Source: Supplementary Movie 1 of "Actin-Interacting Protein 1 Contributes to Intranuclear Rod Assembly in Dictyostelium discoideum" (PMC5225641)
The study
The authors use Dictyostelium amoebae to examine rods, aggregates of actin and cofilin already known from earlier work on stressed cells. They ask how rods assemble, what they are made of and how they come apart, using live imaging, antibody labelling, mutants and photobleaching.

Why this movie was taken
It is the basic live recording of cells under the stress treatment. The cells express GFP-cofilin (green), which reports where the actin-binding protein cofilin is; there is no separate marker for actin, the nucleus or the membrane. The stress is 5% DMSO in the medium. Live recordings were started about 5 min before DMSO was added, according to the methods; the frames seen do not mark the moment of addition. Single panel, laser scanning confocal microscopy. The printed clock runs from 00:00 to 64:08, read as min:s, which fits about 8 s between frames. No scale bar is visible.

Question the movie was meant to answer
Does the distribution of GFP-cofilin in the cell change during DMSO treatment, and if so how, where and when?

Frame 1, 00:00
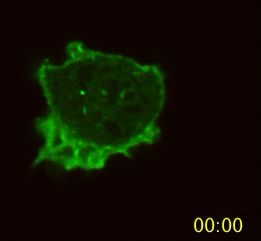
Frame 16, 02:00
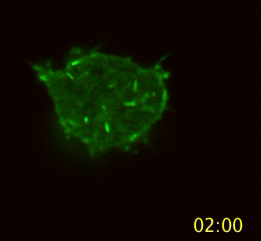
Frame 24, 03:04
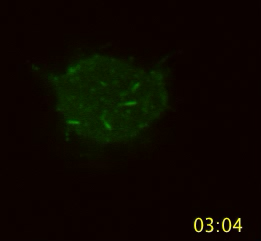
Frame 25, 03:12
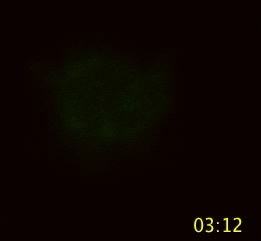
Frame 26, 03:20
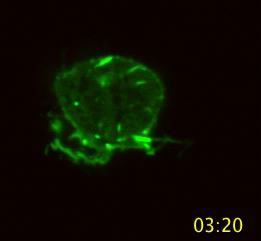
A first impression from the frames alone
Two waves of rods: an early scattered set largely vanishes before the lasting interior and cortical sets build up. At 01:44-02:00 many short, thin rods are scattered through the cytoplasm. At 03:20 several thick cortical and cytoplasmic rods are in view. By 03:36 the brightest cortical rod on the side away from the ruffles and several cytoplasmic rods are gone or faint, although the folded ruffle keeps nearly the same shape and the outline is about the same width. That makes a large focus jump a less complete explanation than for other losses, although a small drift remains possible. By 05:28-07:12 a different layout exists: large rods on the cortex and one interior group. Inference: the early rods may be labile and induced by something else (imaging light, handling, GFP-cofilin expression), with a second, stable generation following the real DMSO arrival. If so, the first rods are not the precursors of the lasting ones. The notes treat rod formation as one process.

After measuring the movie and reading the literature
Early needles fade; two-wave rod story not shown
In one stressed amoeba, many small cofilin needles appear before the lasting central bundle, as the authors already wrote, but the movie jumps focus between the two, at least one rod can be followed from just after the jump into the central group, and the rods at the cell edge are temporary in the plane imaged.

Small GFP-cofilin needles are scattered through this amoeba in the first three minutes, and a bundle of rods dominates its interior later. Are these two separate waves? The tests that would decide it, a z-stack, a mark of DMSO arrival and a mock addition, do not exist for this movie, so cause is untested. Everything below is one cell.

The early needles are real, but the comparison that would show them vanishing is unsound. Over frames 1-24 the sectioned outline shrinks by a third, frame 25 is almost blank and frame 26 is another plane. Fine texture is uncorrelated across the jump and rods match no better than chance, 4 of 16 against 3.0. In 3 of 3 later blank frames the bundle is hidden and returns in the next frame. So the needles at 02:00 cannot be declared lost or kept at 03:20.

After the reset the first reader is partly right: 14 of 27 objects are lost within two frames, and the bright top rod fades while the ruffle barely changes. Dissolution or a settling plane would both do this. Yet there is no empty interval: 16-22 bodies in every frame from 26 to 36. One of five interior-group objects, a long rod, can be followed by eye in every frame from 26 to 39. My automatic tracks do not add to this: 2 of 5 reached frame 26, but shuffled frames did as well in 25% of trials and tighter gates broke the long rod's track. Whether that rod was already nuclear at 03:20 is unknown.

The cortical set was also called lasting. In this plane it is not: median bright cortical area falls from 284 px at frames 50-61 to 0 at 86-97 while cytoplasm brightness is steady and interior rods remain. Small rim spots recur in some frames, weak patches return late under a relative threshold, and rods outside the plane cannot be counted.

The source paper already states that needles first appear in the cytoplasm and disappear after 5 min of DMSO, then rods form in the nucleus. None of its six figures plots this. A separate trigger is a fair caution, since tagged cofilin and light induce rods in neurons, but expression here is near endogenous and untreated cells show no rods. Related work shows cytoplasmic rods under azide, hyperosmotic or acid stress.

Verdict: early labile rods are plausible and already described; two generations with different triggers are not shown. The other four movies cannot test it. What is left is one cell's transient cortical rods.

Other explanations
1. Two separate generations with different triggers, about 10%. For: top rods lost at 26-28, new cortical rod elsewhere by 35-42, 14 of 27 objects lost within two frames; tagged wild-type cofilin and imaging light induce rods in neurons (PMC3877059). Against: no empty interval, one long rod continuous by eye into the interior group, GFP-cofilin about equal to endogenous, no rods in control fixed or untreated live cells of Figures 1 and 6. Untested: trigger.
2. All apparent change is focus, about 15%. For: the reset and chance-level matching. Against: needles increase over frames 4-16, the paper also says they disappear, and cortical rods are lost with the rim in view and cytoplasm brightness constant, although rods above or below the plane cannot be counted.
3. Early needles are direct precursors of the bundle, about 10%. For: the long rod. Against: it is first seen after the plane jump, may already have been nuclear, and the tracker does no better than the shuffled control. Undecided.

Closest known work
PMC5225641 (source, opened) is nearest: transient cytoplasmic needles, then nuclear rods, under 5% DMSO; it treats them as one process and, in the passages read, does not mention cortical rods. PMC8635511 (opened, passages): Dictyostelium GFP-cofilin moves from cortical areas into cytoplasmic rods with azide; rods also with sorbitol, DNP and low pH, transient in glucose deprivation; no DMSO two-wave result in the passages read. PMC3877059 (opened, passages): spontaneous and light-induced rods in neurons overexpressing tagged cofilin. PMC8119500 (opened, passages): general statements that rods are transient under stress. Left as new: only the rise and clearing of cortical rods in one cell.

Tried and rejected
Automatic back-tracking as proof of continuity: rejected, 2 of 5 real against at least 2 of 5 in 25% of shuffled runs, and it breaks at tighter gates. Matching across the frame 25 jump: chance level, so no rod can be called lost or kept across it. Forward tracks from frame 26 can merge neighbours. DoG>25 counts include ruffle and cortical texture, so counts before and after frame 25 are not compared. Loss of cortical rods by bleaching: rejected for frames 50-97, cytoplasm 44-46 throughout. Other movies as a repeat: unsuitable. Five literature searches found no closer DMSO time course.

